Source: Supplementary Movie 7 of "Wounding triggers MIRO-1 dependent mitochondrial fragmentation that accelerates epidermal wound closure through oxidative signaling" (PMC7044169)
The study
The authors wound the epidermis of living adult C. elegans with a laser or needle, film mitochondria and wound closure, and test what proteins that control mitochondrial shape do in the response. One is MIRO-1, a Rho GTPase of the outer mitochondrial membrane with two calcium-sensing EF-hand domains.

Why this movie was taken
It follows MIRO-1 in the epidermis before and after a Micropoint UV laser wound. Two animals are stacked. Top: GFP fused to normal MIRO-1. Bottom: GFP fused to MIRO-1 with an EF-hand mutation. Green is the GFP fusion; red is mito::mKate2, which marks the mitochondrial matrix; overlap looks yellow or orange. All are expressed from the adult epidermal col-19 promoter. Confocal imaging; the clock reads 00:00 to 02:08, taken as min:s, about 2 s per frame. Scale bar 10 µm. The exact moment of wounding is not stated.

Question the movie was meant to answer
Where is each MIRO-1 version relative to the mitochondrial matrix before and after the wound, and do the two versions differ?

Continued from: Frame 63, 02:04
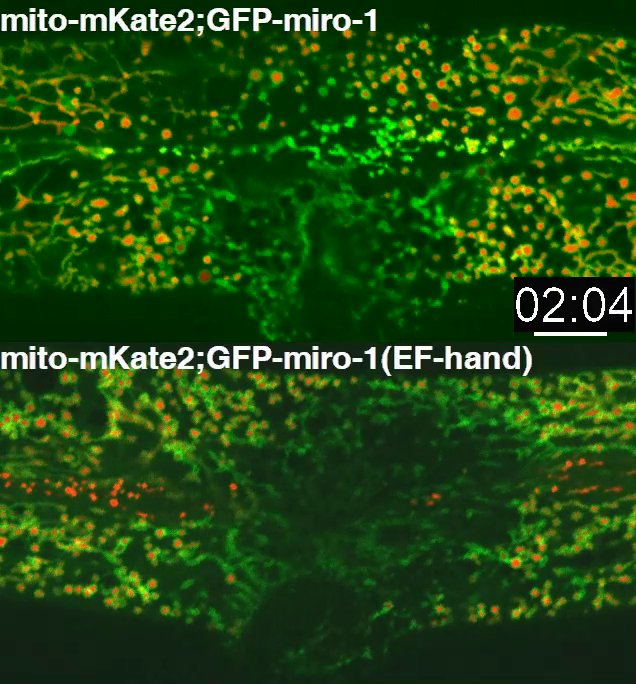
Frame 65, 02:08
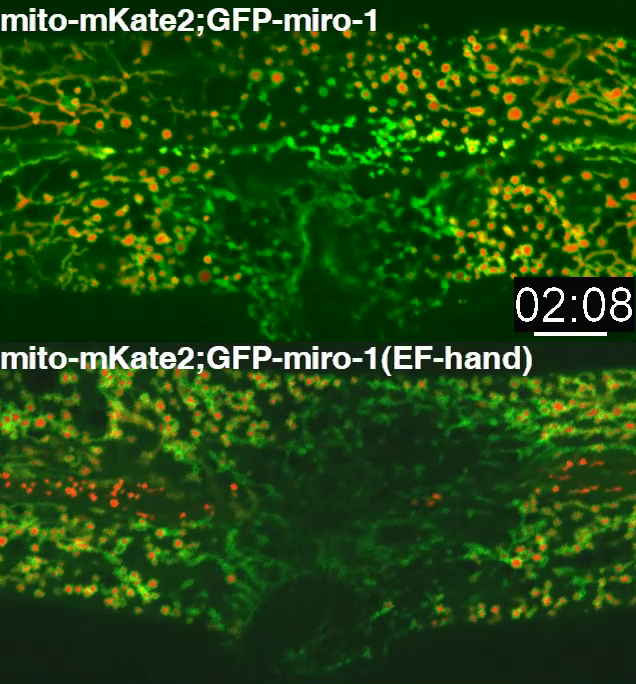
Mitochondria in both epidermises do not visibly change over these last 4 s, so the fragmented state lasts to the end of the movie. The round units, the connected tubules beyond them and the matrix-poor remnants beside each wound all hold their form and place.

Both MIRO-1 versions are still on mitochondria, but the matrix beneath them is no longer arranged as it was before injury. In mutant hyp7 flanking the damaged zone, GFP-MIRO-1(EF-hand) still marks some elongated profiles while mKate2 is confined to separate compact cores within or along them. The matrix has probably condensed or divided inside outer membrane that is still continuous, although tightly packed round units could look similar at this resolution. Around the normal-MIRO-1 wound, GFP more often closely rims single cores. Whether the EF-hands cause that difference cannot be settled from one animal each.

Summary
The adult epidermis is mostly the hyp7 syncytium, with a seam syncytium along each flank. Its mitochondria normally form branched tubules with MIRO-1 in their outer membrane. Both networks were intact through 00:08 and punctured by 00:10. Mitochondria nearest each hole lost most mKate2 but left GFP-marked remnants, amid a matrix-label haze that was almost gone by 00:14. The loss then moved outward beyond 12 µm, across the seam, over about 4 s, so inner membranes probably failed progressively; laser bleaching alone is unlikely. Farther out, mitochondria became dots that kept their matrix, already beginning across the seam at 00:10 in the normal-MIRO-1 animal. By 00:22–00:28 many there were round units with mKate2 cores and GFP-MIRO-1 rims. Mutant seam and hyp7 also broke up, and outlying hyp7 rounded gradually until about 01:32. One round pair in each animal merged at about 00:20–00:36, and single units still lost matrix label up to about 01:00. A calcium wave is a plausible trigger, but calcium was not measured; mechanical or osmotic stress could contribute. Rounding probably combined division with shape change. Both tissues then stayed nearly stable to 02:08, with some tubules surviving, no visible network recovery and no clear repopulation of the damaged zones.

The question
The movie answers this partly. Localization is fairly clear: at 00:00 both MIRO-1 versions follow matrix-labelled hyp7 tubules, though the membrane and matrix cannot be resolved apart. At 00:28, 01:32 and 02:08, both remain around retained matrix and on matrix-poor remnants near the wound. Intact EF-hands are therefore not needed for targeting or retention. The versions may differ in arrangement: normal MIRO-1 more often rims single round cores, whereas the mutant also marks elongated profiles containing compact cores, with slower distant rounding. One animal each, unequal wounds and expression, and possible endogenous MIRO-1 leave the cause open. The mutant's GFP lapse at 00:26 is probably technical.

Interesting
First, mutant matrix forms compact cores within GFP profiles that still look elongated (00:28–02:08). Matrix may constrict before outer-membrane division, and the mutant might delay that second step. Confidence is moderate for the pattern, low for the mechanism. Super-resolution imaging with a second outer-membrane marker, in miro-1 and drp-1 null backgrounds, would test it.

Second, MIRO-1 outlasts the matrix label, both in the zone that spreads from each wound (00:10–00:14) and in single normal-MIRO-1 units that lose mKate2 later while their GFP stays bright (about 00:36–01:00). A mutant seam dot also lost its mKate2 within about 4 s (00:34–00:38), while its neighbours kept theirs. Permeability transition or rupture could explain this. Confidence is high for the loss and for GFP persistence, moderate for membrane failure, because only the matrix label is seen. An inner-membrane marker, a membrane-potential dye, correlative electron microscopy and hours-long imaging with mitophagy reporters would help.

Third, seam and hyp7 mitochondria both fragment, including hyp7 across the presumed seam from the normal-MIRO-1 wound (00:10–00:28). A signal may pass between syncytia, or travel around the body within hyp7, although direct damage or mechanical stress could reach both. Confidence is moderate for the spread, low for transmission. Simultaneous calcium imaging, wounds restricted to hyp7 and gap-junction disruption would test it.

